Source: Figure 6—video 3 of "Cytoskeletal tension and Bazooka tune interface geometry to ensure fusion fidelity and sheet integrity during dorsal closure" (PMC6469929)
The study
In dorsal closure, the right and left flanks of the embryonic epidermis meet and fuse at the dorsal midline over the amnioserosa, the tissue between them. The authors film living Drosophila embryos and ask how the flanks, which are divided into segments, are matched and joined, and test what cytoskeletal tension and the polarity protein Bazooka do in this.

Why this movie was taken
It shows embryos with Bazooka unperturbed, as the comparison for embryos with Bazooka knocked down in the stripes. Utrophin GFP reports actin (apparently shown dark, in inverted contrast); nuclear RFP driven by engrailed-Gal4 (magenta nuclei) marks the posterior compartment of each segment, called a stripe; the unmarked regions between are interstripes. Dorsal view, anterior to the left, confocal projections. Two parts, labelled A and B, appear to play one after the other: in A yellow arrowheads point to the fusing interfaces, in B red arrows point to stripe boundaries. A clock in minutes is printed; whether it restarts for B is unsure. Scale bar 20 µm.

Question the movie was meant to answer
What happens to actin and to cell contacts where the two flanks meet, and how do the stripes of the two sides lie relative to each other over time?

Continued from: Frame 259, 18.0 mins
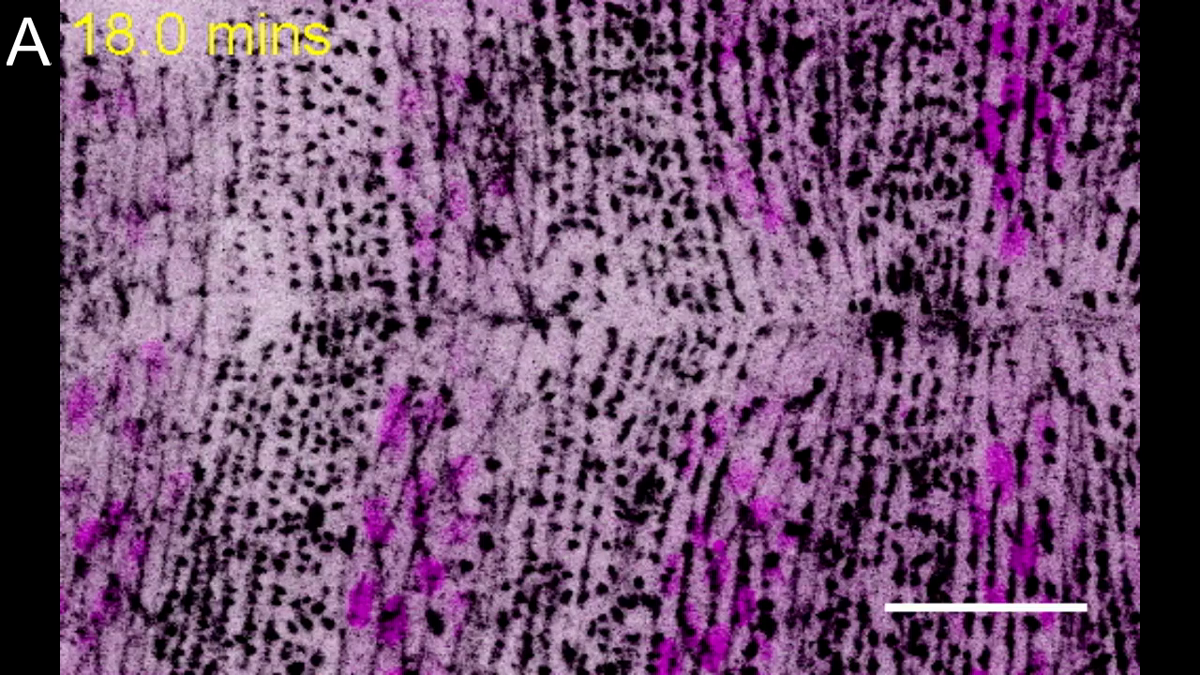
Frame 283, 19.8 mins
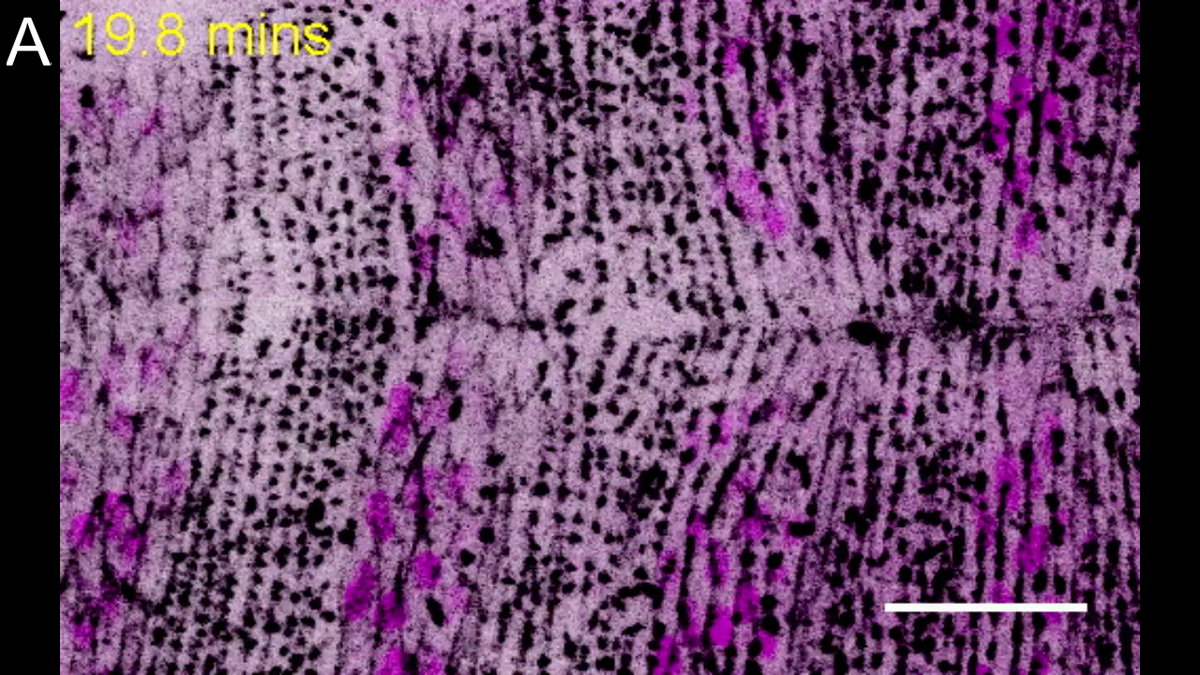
The embryo now moves its flanks together only slowly and is finishing the seam locally. Engrailed-marked nuclei on both sides come closer by at most about 1 µm, mostly at the first stripe, and the first and fourth stripes part by roughly 2 µm along the body axis. This is the same narrowing and lengthening as before, at small amplitude, and the facing stripes stay opposite without sliding.

At the second stripe, where arrowheads mark fusing interfaces, Utrophin-GFP-marked actin forms a thin, slightly stepped line between the flanks, and a long contact from the upper flank comes to meet it. These cells have probably replaced the shared cable with individual cell contacts, though actin cannot show junction strength.

Posteriorly, the clump just above the seam shrinks and breaks up, leaving a fine midline, as expected if residual cable actin is still being cleared. The compact focus flattens along the seam and slips about 3 µm anteriorly while neighbouring tissue edges the other way, after appearing joined to lower-flank rods. It therefore belongs to neither flank's edge; it is probably a mobile or contracting actin remnant, or a small cell squeezed at the seam.

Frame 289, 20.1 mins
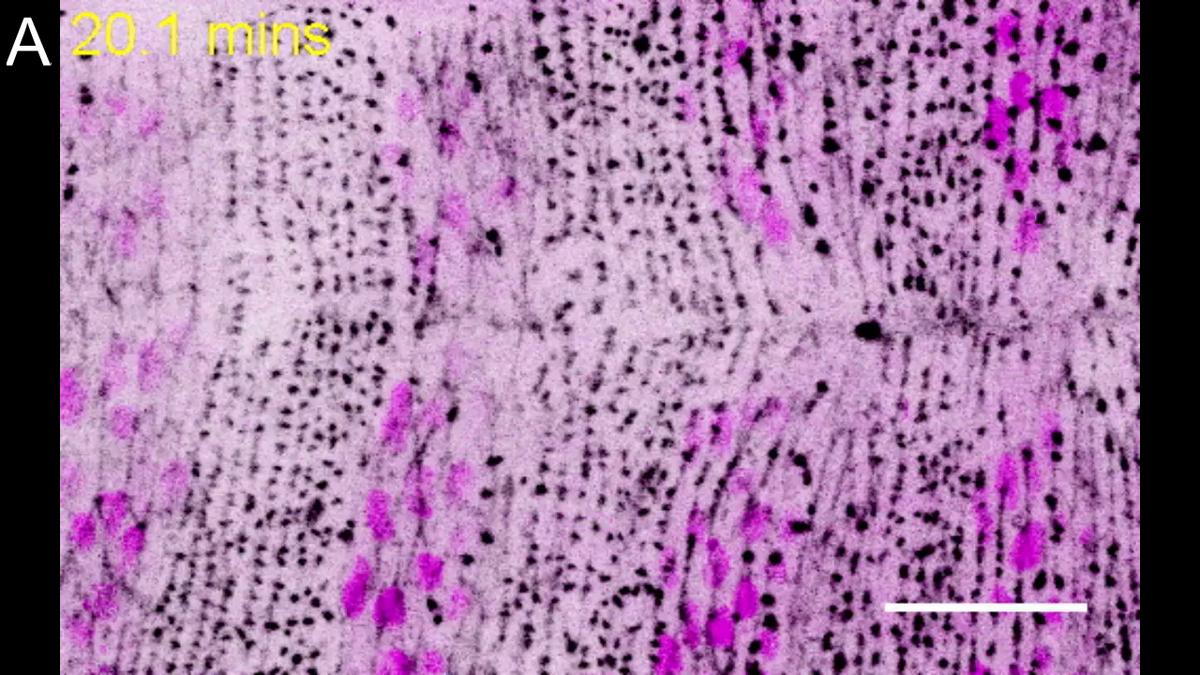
The fused epidermis is essentially at rest over these 0.3 minutes: engrailed-marked nuclei on both flanks and the compact seam focus keep their positions to within about a micrometre. Utrophin-GFP fades across the whole field at once, including far from the seam, so this is a display or exposure change rather than actin loss.

The gentler contrast does rank the actin structures. The hair- or denticle-like puncta and the compact focus stay dense, whereas the second-stripe seam and the posterior clump become faint smears. The seam therefore holds little concentrated actin now, consistent with earlier cable disassembly, and the clump described at 19.8 minutes was probably exaggerated by harsh contrast. The fuller nuclei likewise suggest that dark actin had partly masked them since about 18.0.

Around the third stripe, contacts from both flanks slant posteriorly and meet at the midline in a shallow chevron. This near-symmetry suggests matched flanks dragged together, probably by the posteriorly travelling canthus.

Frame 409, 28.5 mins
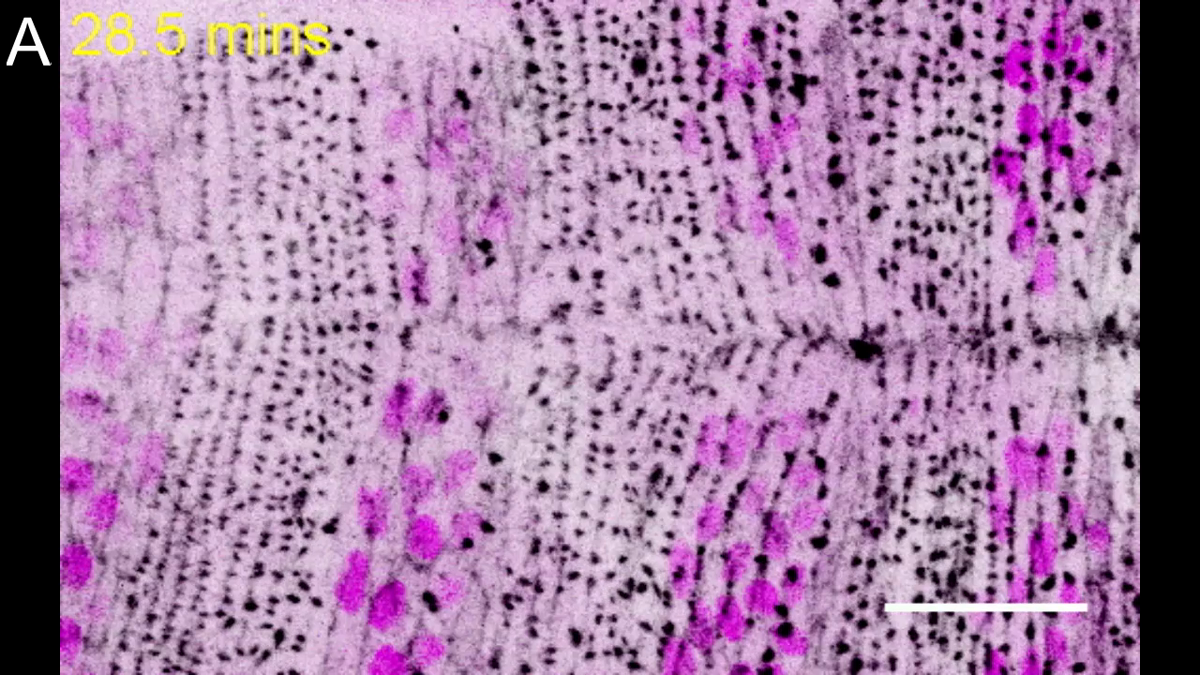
The fused flanks are still being drawn together, now along the whole visible seam. Facing tissue approaches by about 4 µm at the first stripe, where the lower flank does most of it, and by roughly 1.5–2 µm at the second to fourth. At the fourth stripe the upper flank's engrailed-marked nuclei move about 4 µm toward the midline, mostly after 25.8 minutes, while the seam shifts about 1.5–2 µm the same way and the lower nuclei stay nearly still. The first and fourth stripes also part by about 4 µm along the body axis. Cells beside the seam are probably shortening across the midline as stretch is released, so the tissue lengthens. Facing stripes stay roughly opposite without clear sliding.

Posterior to the fourth stripe, Utrophin-GFP-marked actin appears from about 24–26 minutes and becomes a dense, jagged seam by 28.5; contacts ahead of the compact focus also darken. The seam may be reassembling or concentrating actin, but haze clears there simultaneously, so deeper seam actin may simply be entering the projection. The earlier fading may therefore have overstated cable dismantling. The focus persists and now largely travels with the seam.

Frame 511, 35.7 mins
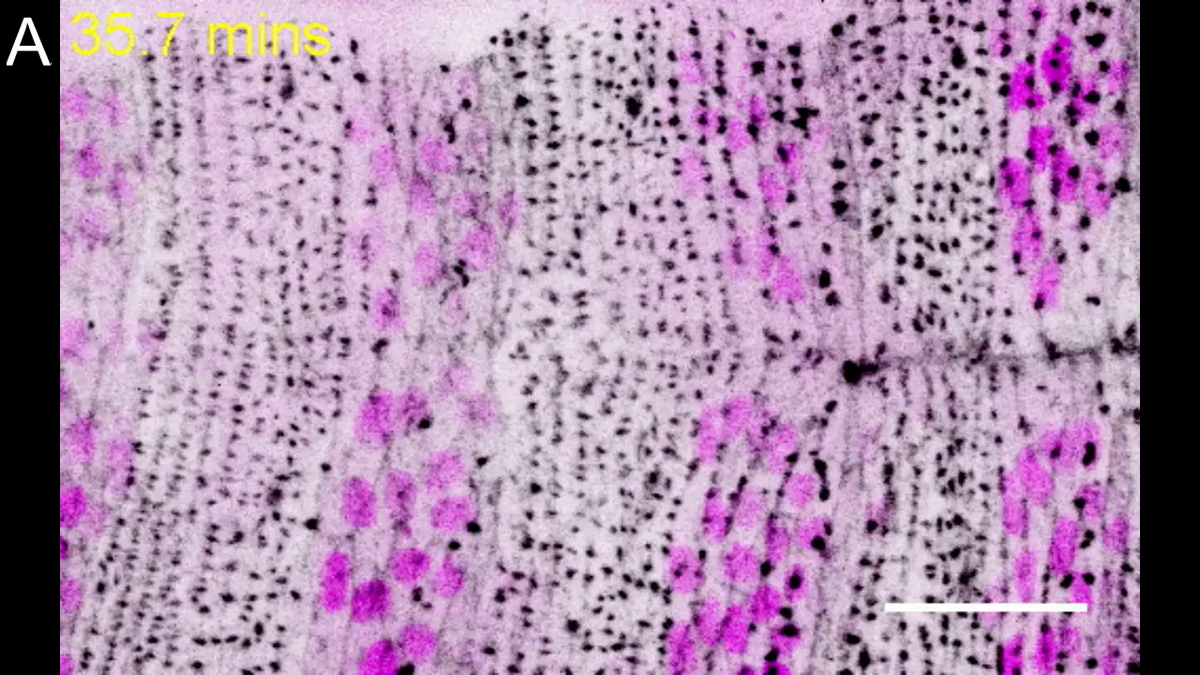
The fused flanks keep relaxing inward at every visible stripe. At the third, the nearest upper-flank engrailed-marked nuclei advance about 4–5 µm toward the midline, while those opposite hold place or edge slightly toward them; facing tissue at the first, second and fourth stripes comes about 2 µm closer. Drift of the whole embryo would not bring facing nuclei together, so cells beside the seam are probably still shortening as closure stretch is released. The first stripe shifts about 2.5 µm anteriorly and the fourth about 1 µm posteriorly, so the tissue also goes on lengthening along the body axis.

Utrophin-GFP-marked actin clears from the slanted contacts just ahead of the compact focus. Behind it the diffuse, jagged seam sharpens into a fine, nearly straight line that is still about as dense posteriorly as before, so these contacts are being tidied rather than stripped of actin here. The focus sits at the junction between the two. It shifts about 2 µm toward the lower flank, more than the seam behind it.

Second-stripe halves shift anteriorly together by about 2 µm and stay opposite, as expected if firmly joined.

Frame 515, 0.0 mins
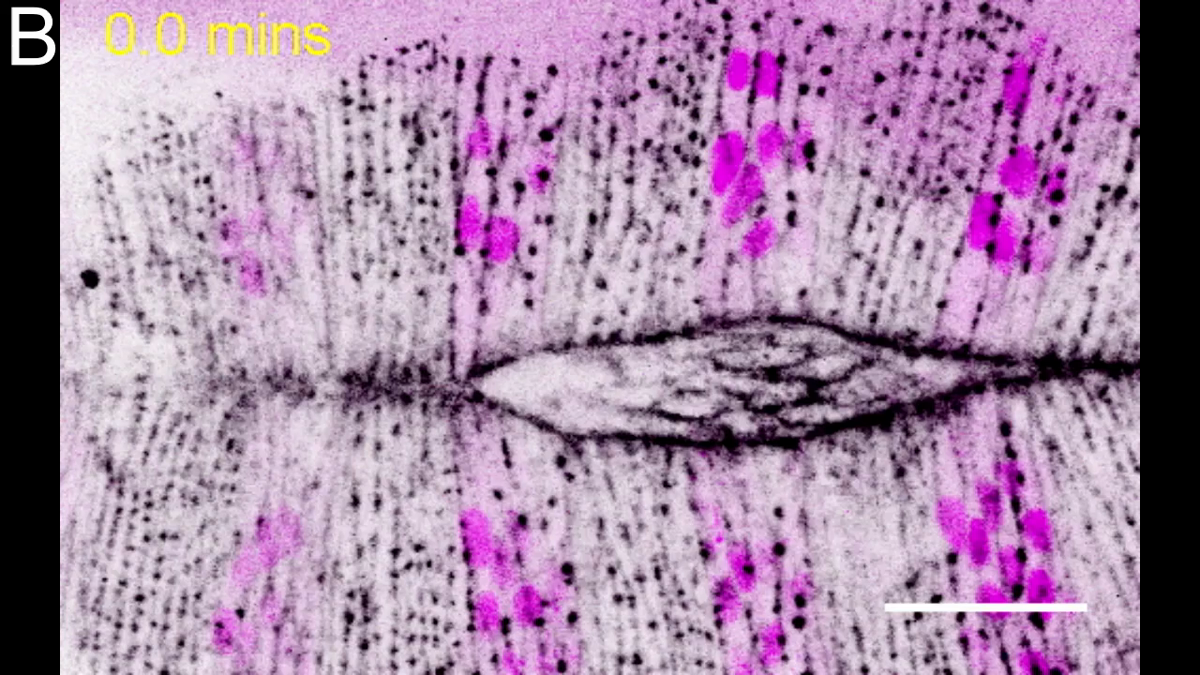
Part B restarts the clock on a closure still in progress, probably in another embryo, so nothing here continues from the sealed seam of part A. The amnioserosa is still exposed in an opening about 50 µm long and 12 µm wide, bordered by two thick Utrophin-GFP-marked cables. These meet at an anterior canthus by the second stripe and converge again near the fourth, so zippering can approach from both ends. Amnioserosa outlines are dense and crumpled posteriorly but sparse near the anterior canthus, where cells may already be sinking or lie out of focus.

Behind the anterior canthus, seam actin fades and breaks up toward older contacts, repeating part A's gradient.

Faint RFP also fills the engrailed cells here and traces their stripes to the leading edge, giving a better test of matching than nuclei alone. The second-stripe halves reach the canthus together, while the third and fourth face each other across the gap, roughly aligned before contact.

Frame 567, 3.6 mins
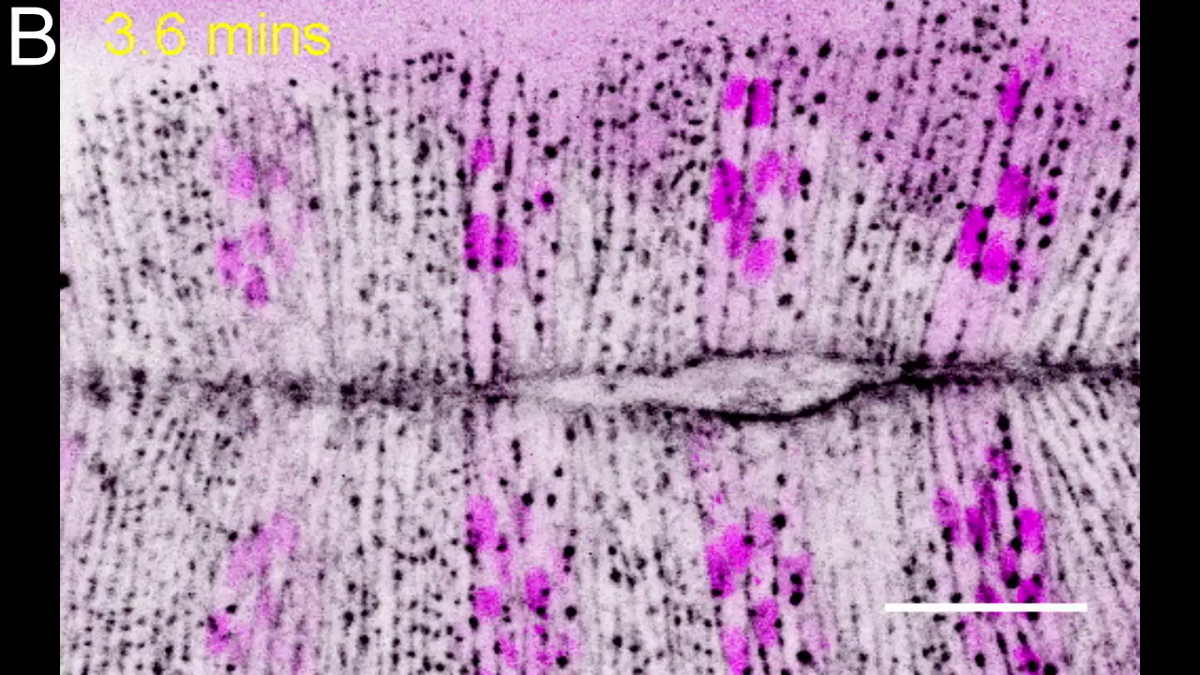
The embryo closes this opening from both ends and both sides. The gap halves, from about 12 to 6 µm, as each leading edge moves in by roughly 3 µm. Third-stripe engrailed-marked nuclei in both flanks follow by about 2 µm, so the sheets are feeding in tissue, more symmetrically than in part A. The posterior canthus advances about 8 µm, the anterior one about 4–5 µm, confirming zippering from both ends.

The amnioserosa's Utrophin-GFP-marked outlines fade from front to back, mostly within 2.7 minutes, while epidermal puncta stay dense. This fits cells sinking or losing junctional actin rather than a general change in contrast. The cables also thin before contact, along the upper edge and the anterior slit; only the posterior lower cable stays thick. Tension may be falling there, or those edges may be bending out of focus.

The faintly filled fourth-stripe halves now meet at the posterior seam, overlapping to within about a cell width, and third-stripe halves still face each other. Matching appears largely set before contact.

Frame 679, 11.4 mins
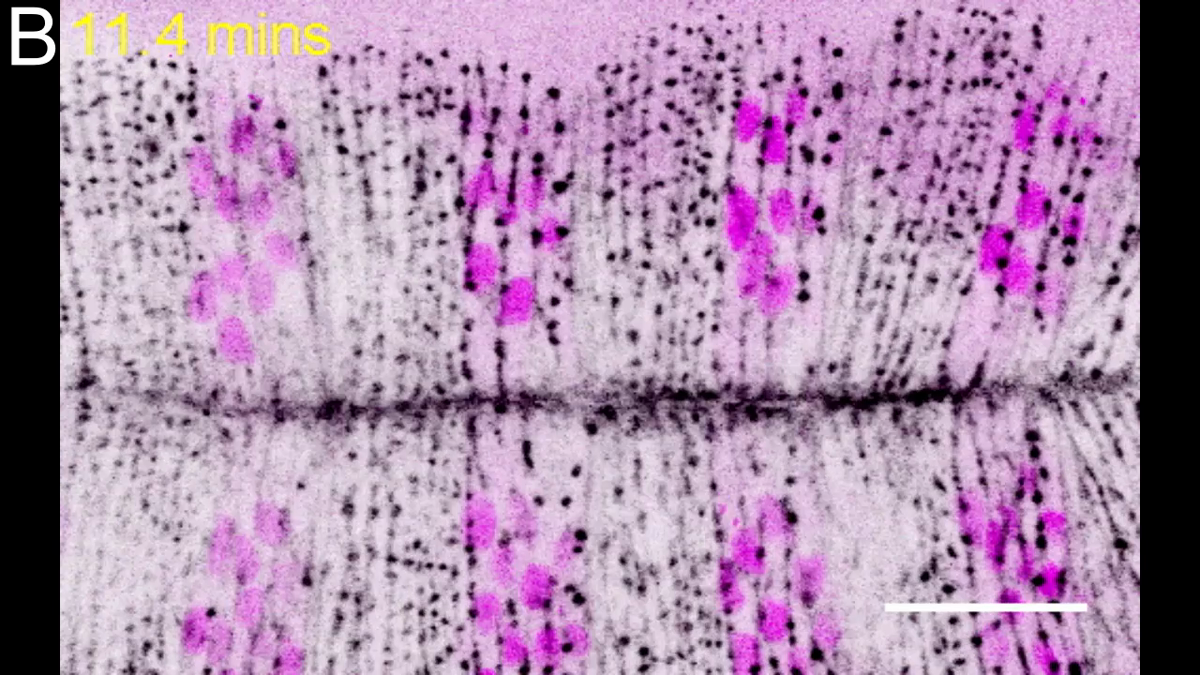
The embryo seals its opening and begins stripping cable actin from the new seam. The gap narrows to a slit by about 6.3 minutes, then to a pinhole just behind the third stripe that is still open at 9.3 and gone by about 9.9. At the third stripe the upper leading edge moves about 4–5 µm toward the midline and its engrailed-marked nuclei follow by about 3 µm, while the lower nuclei barely move, so the upper flank is feeding in tissue. Facing nuclei also approach by about 2.5–5 µm at the first two stripes, although the first was already fused, and the first and fourth stripes part by about 5 µm along the body axis. Joined tissue is therefore probably already relaxing while the last gap closes.

The two Utrophin-GFP-marked cables merge into one dense, beaded band from the third to the fourth stripe. Seam actin is pale anterior to the first stripe and pales posterior to the fourth, as expected if cables disassemble outward from both zippering fronts. A weak patch remains behind the second stripe, where the edges met with thin cables, so seam actin probably reflects what each edge brought as well as contact age.

The second-, third- and fourth-stripe halves now meet within about a cell width, supporting matching before contact, though the dense actin hides the exact boundaries.

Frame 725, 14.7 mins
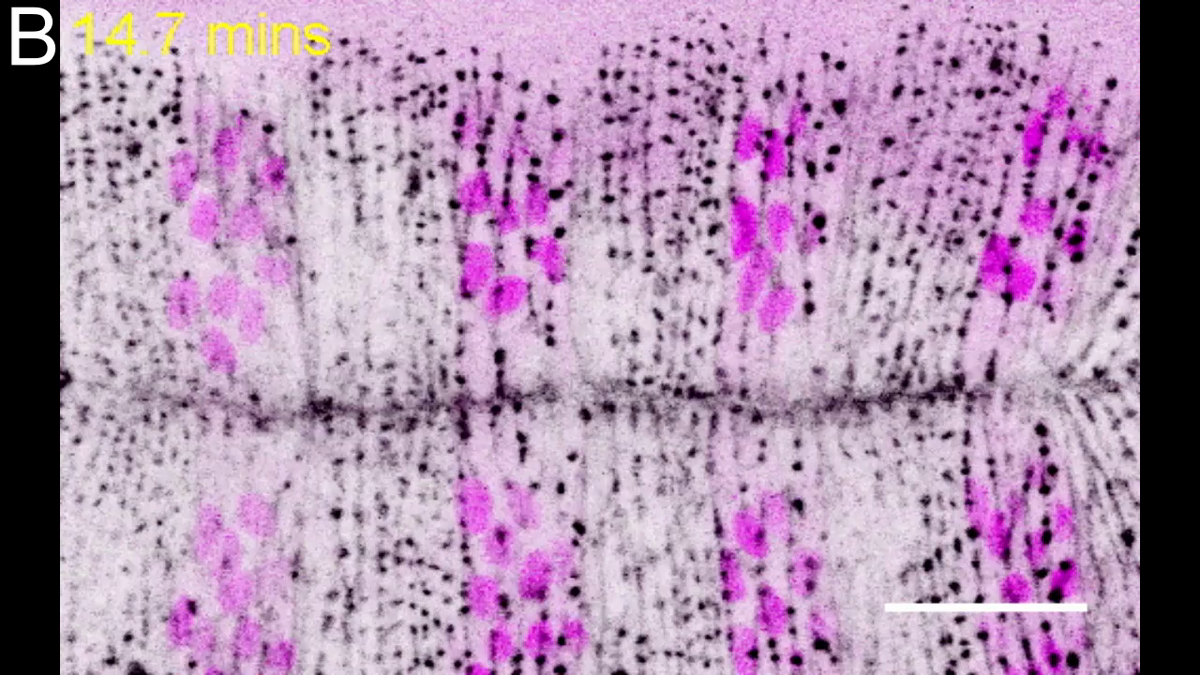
The fused embryo is now dismantling its merged cables, while the cells beside the seam keep shortening across it. The Utrophin-GFP-marked band stays dense until about 13 minutes, then pales into a frayed, beaded line by 14.7. Nearby epidermal puncta mostly stay dense, so this is mainly local actin loss. The loss is uneven: actin persists in clumps behind the first stripe and ahead of the fourth.

Facing engrailed-marked nuclei approach by about 2–2.5 µm at the third stripe, with both flanks contributing, and by roughly 1–2 µm at the first and second. The first stripe also drifts about 1.5 µm anteriorly while the fourth edges posteriorly. Tissue that had been stretched dorsally is therefore probably relaxing, narrowing across the midline and lengthening slightly along the body axis.

As the band thins, actin along the second stripe's anterior edge runs almost continuously from one flank to the other. Third- and fourth-stripe halves also stay in register without clear sliding, strengthening the case for cell-width matching.

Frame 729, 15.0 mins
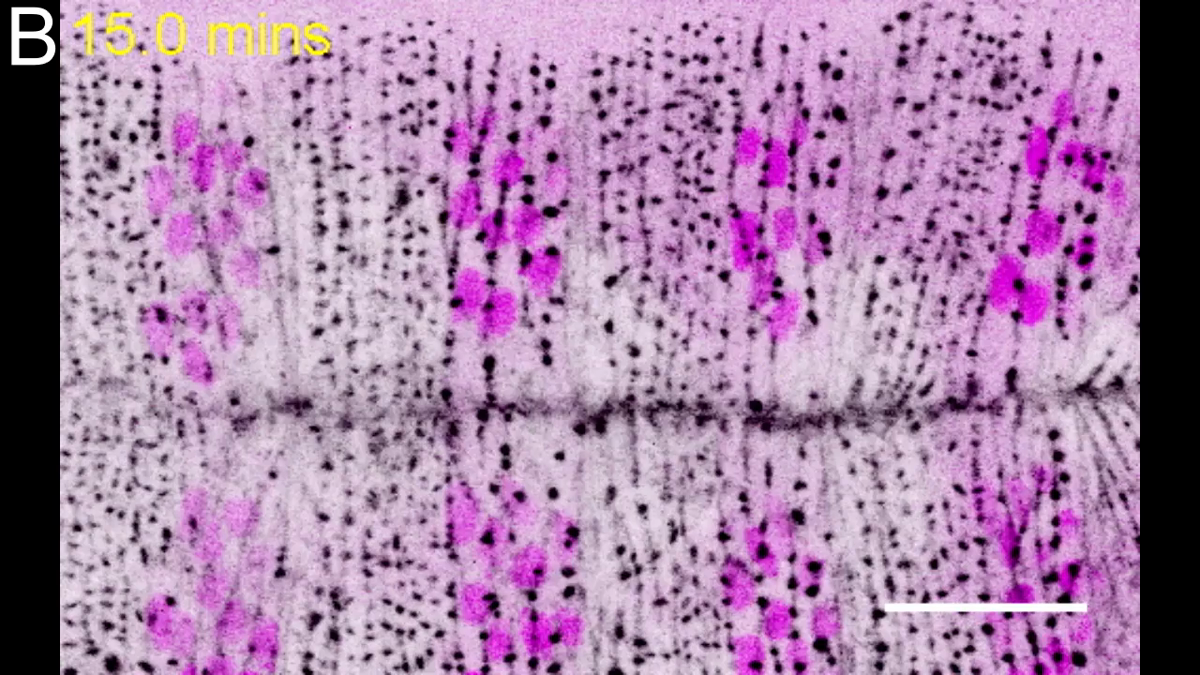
The embryo keeps relaxing around its fused seam, but the displacement is too large for 0.3 minutes, so an unrecorded interval is likely, as in part A, and no rate can be read. The first stripe moves about 2 µm anteriorly in both flanks while the fourth shifts about 1 µm posteriorly. Facing engrailed-marked nuclei also approach by roughly 1 µm at the first, second and fourth stripes, continuing the pattern of narrowing across the midline and lengthening along the body axis.

Utrophin-GFP-marked actin fades at the first stripe, and the clump behind it shrinks, while beads remain or sharpen from the second stripe toward the fourth. Dismantling therefore stays patchy. Actin puncta become clearer in rows nearer the seam in the upper first interstripe, perhaps as hair or denticle precursors spread dorsally, although a change in focus could also reveal them.

Facing stripe halves shift together without sliding, and actin lining the second stripe's anterior edge still meets across the seam, so the match survives this relaxation.

